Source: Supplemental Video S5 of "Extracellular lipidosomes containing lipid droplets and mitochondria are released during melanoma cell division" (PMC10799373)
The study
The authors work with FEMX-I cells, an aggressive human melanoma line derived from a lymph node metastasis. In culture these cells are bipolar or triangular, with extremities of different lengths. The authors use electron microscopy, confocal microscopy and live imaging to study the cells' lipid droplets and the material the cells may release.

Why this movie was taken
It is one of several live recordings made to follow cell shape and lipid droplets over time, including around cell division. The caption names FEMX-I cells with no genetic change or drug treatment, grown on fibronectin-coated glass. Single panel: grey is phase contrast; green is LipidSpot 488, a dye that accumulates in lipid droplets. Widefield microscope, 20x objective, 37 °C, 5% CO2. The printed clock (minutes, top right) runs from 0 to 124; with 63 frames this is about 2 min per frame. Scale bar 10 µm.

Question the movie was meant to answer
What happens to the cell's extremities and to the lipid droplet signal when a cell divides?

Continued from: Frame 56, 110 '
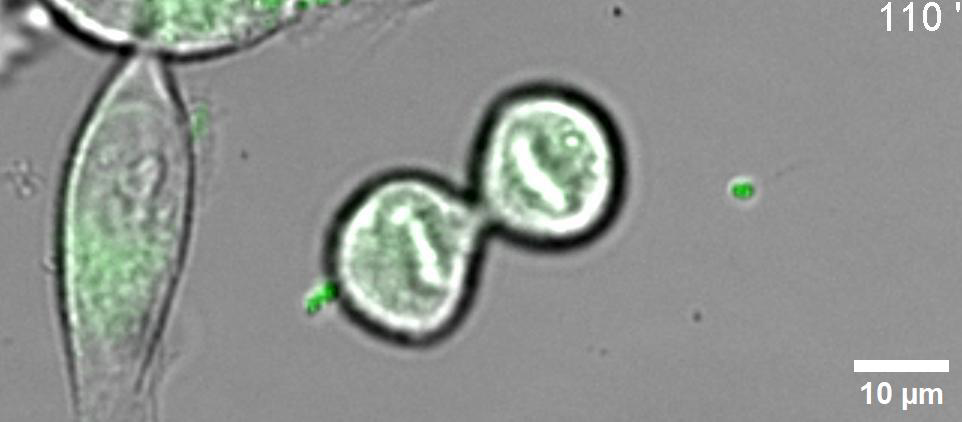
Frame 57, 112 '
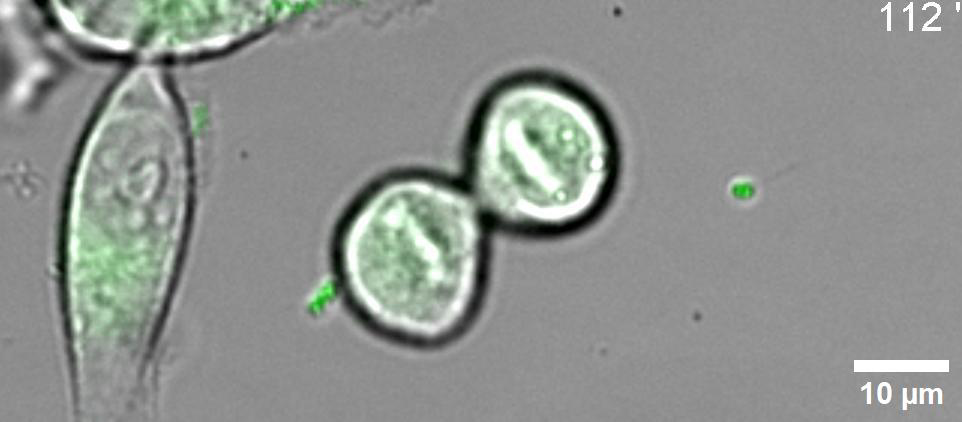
The ring has probably reached its limit against the packed midzone microtubules, and the daughters now settle against each other rather than pushing apart. The neck is hardly thinner than at 110 min, but it has shortened and the daughters' facing edges almost abut. The daughter beside the fragment loses its taper and draws its outer pole in by almost 1 µm; its sister swings about 2 µm around the junction. The chromosome sets stay about 14 µm apart, so this is probably cortical rounding on a flexible bridge, with weak adhesion, and not more spindle work.

The retreating daughter again shows a continuous edge beside the abandoned fragment, which keeps its LipidSpot signal and still abuts that edge. This favours overlap or contact over fusion.

Its sister, on the shorter extremity's side, now shows three refractile bodies: the ringed one, one at the cortex and one by the chromosome band. They could be large droplets or vesicles newly in focus; phase optics may exaggerate the ring, so I trust it less as a droplet arrangement.

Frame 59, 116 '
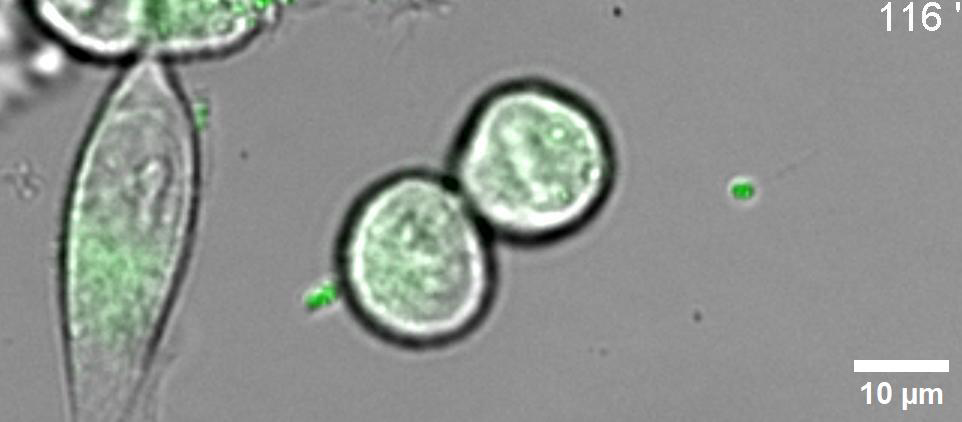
The daughters are probably leaving telophase, with their chromosome sets starting to decondense as nuclear envelopes re-form. The band beside the abandoned fragment breaks into granules by 114 min, and its sister's dims then fragments by 116 min. Loss of Cdk1 activity would drive this, but such rapid fading could also include the sets tilting out of profile. A focus change alone is less likely for the first fading, because the flat neighbour's nucleus looks unchanged until 114 min. No new nuclear outline is visible.

The daughters also draw about 1 µm closer and flatten against each other, widening the narrow junction to a contact of roughly 5-6 µm. A boundary still separates them, so adhesion or overlap hiding the bridge fits better than furrow regression; cadherins could contribute.

In the daughter beside the fragment, LipidSpot signal shifts away from the junction, its outer half becoming about 30% brighter than the inner one; its sister is biased the same way. Droplets may be regrouping around each old spindle pole. Two LipidSpot-ringed bodies persist in the sister, making lasting droplet-associated structures more plausible than I allowed at 112 min. The fragment stretches against its daughter's edge but keeps its lipid outside, with no visible uptake.

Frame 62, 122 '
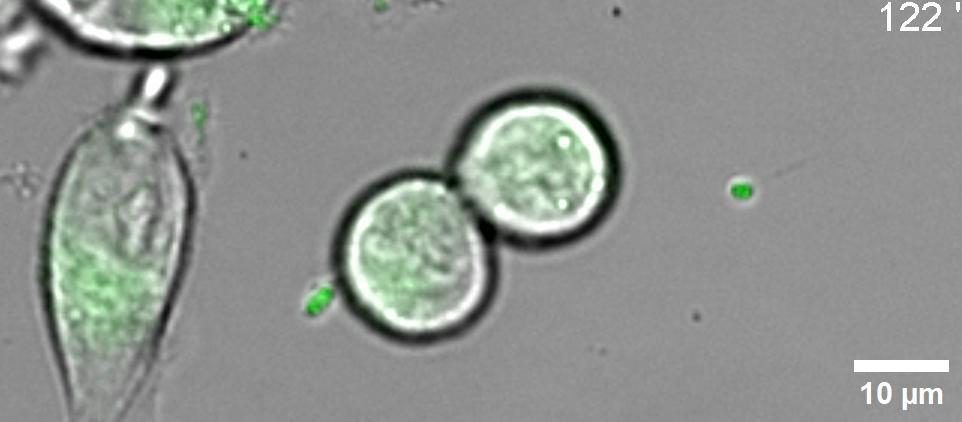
The daughters stay round and pressed together in what is probably late telophase. The last trace of a chromosome band in the shorter-extremity daughter is lost to an even mottle by 118 min and does not return, which supports decondensation over a brief tilt. No nuclear outline or respreading shows yet, so adhesion has probably not been rebuilt. In the daughter beside the fragment the LipidSpot signal is now about 50% brighter in the outer half, so its droplets continue to gather away from the junction. Two refractile bodies persist in its sister, but their LipidSpot rings are less distinct. The abandoned fragment swings and clears its daughter's edge at 120 min, then nearly touches it again by 122 min, with its lipid still outside, which further weakens fusion.

The flat neighbour, unchanged at 118 min, abruptly withdraws its tapered end by almost 5 µm by 120 min, probably because an adhesion failed under actomyosin tension. Its cytoplasm pulls back, leaving a short, refractile stalk that tilts by 122 min as its hold on the adjoining cell apparently loosens. The LipidSpot-positive material left outside its flank when that edge drew in earlier stays on the substrate, supporting lipid deposition by retraction outside division too.

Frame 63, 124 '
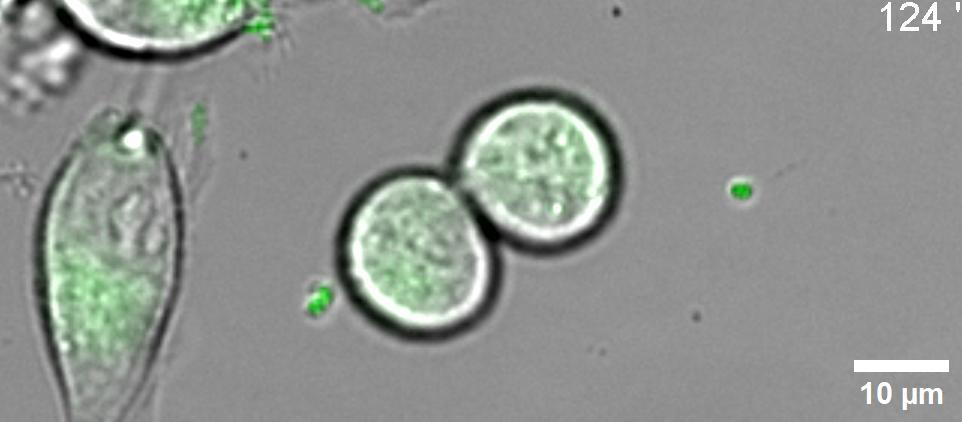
The flat neighbour finishes releasing its tapered end. The stalk that still spanned the gap to the adjoining cell at 122 min has collapsed by 124 min into a refractile knob at the neighbour's blunter tip, leaving only faint fibres across the gap. This supports the loosening grip I suggested, with actomyosin and membrane tension probably recovering the stalk's contents. The LipidSpot-positive material beside its flank stays outside on the substrate.

The daughters remain round and pressed together, with no nuclear outline, respreading or visible abscission, so mitotic exit is incomplete when recording ends. In the shorter-extremity daughter, two refractile bodies are still present in about the same places, the one nearer the junction with LipidSpot signal around it, so they are probably lasting structures and not brief focus effects. The two daughters hold nearly equal total LipidSpot signal, and the one beside the fragment still carries more of it in its outer half.

The abandoned fragment, compact and separate, keeps its lipid. In this division, one extremity's droplets were largely recovered, while the other's were left outside both daughters.

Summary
FEMX-I cells store neutral lipid in droplets and send some into anchored extremities. On entering mitosis, the cell rounds up, probably through cortical myosin tension and adhesion loss, while both tips keep their grip (0-26 min). It recovers the shorter extremity's LipidSpot-positive contents by 36 min. The longer extremity's contents creep inward until the neck collapses at 56-58 min, leaving a lipid-bearing fragment on the fibronectin, linked to the body by a fine thread that can be followed until about 76 min.

The nucleoli disappear by about 40 min, probably with nuclear envelope breakdown, and a long mitosis follows. From 62-66 min LipidSpot signal leaves the cell's middle and gathers in two polar masses on the line between the former extremities, which suggests that the spindle axis is already set. The equatorial band is sharpest at 92 min, and chromatids separate between 92 and 98 min along that line. The cleavage furrow appears at 100-102 min and narrows to about 2 µm by 110 min, presumably through an actomyosin ring. The chromosome bands fade by 118 min, suggesting decondensation. At 124 min the daughters remain round and pressed together, without visible respreading or abscission, and the fragment is still outside.

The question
The movie answers this partly. In this cell, one extremity is withdrawn with its lipid (34-36 min), leaving a thin fibre, while the other is abandoned (from 54-58 min) before anaphase, during rounding and mitosis and not at cytokinesis. The fragment keeps its LipidSpot signal to 124 min. A daughter touches or overlaps it from 108 min and repeatedly until about 122 min, with no visible uptake, and a gap shows at 120 and 124 min. Within the body, signal biased toward the longer extremity evens out by 58 min, splits into two polar masses well before anaphase, and ends nearly equal in the two daughters.

One division cannot show how often extremities are lost; in a companion recording of another dividing cell, the contents of a long extremity were reeled in along a barely visible thread. Widefield imaging cannot count droplets, exclude a very fine tether, or show what else the fragment contains.

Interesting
1. The two extremities had opposite fates. Neck thickness or adhesion strength may decide between recovery and abandonment; the neck's collapse is fairly certain, the cause and the moment of final severing are not. Image membrane, actin and paxillin across many divisions, and vary fibronectin density or myosin activity.

2. Lipid was shared between the probable spindle poles about 30 min before the chromatids parted, and division followed the former cell axis. I am fairly sure of this pattern and of the near-equal totals, but not of what moves the droplets, nor whether one daughter inherited more of the recovered ones, because their identity was lost around 102 min. Label DNA, microtubules and ER, perturb dynein, and photoconvert one tip's droplets.

3. The flat, non-dividing neighbour may also shed lipid. A LipidSpot-positive cluster at its flank held its place while that edge drew in between 74 and 86 min, and it stayed outside to 124 min. I am fairly sure of the sequence, less of the source, since the cluster could have lain beneath the cell. Membrane-label single cells, track retraction, then examine the deposits by correlative electron microscopy.

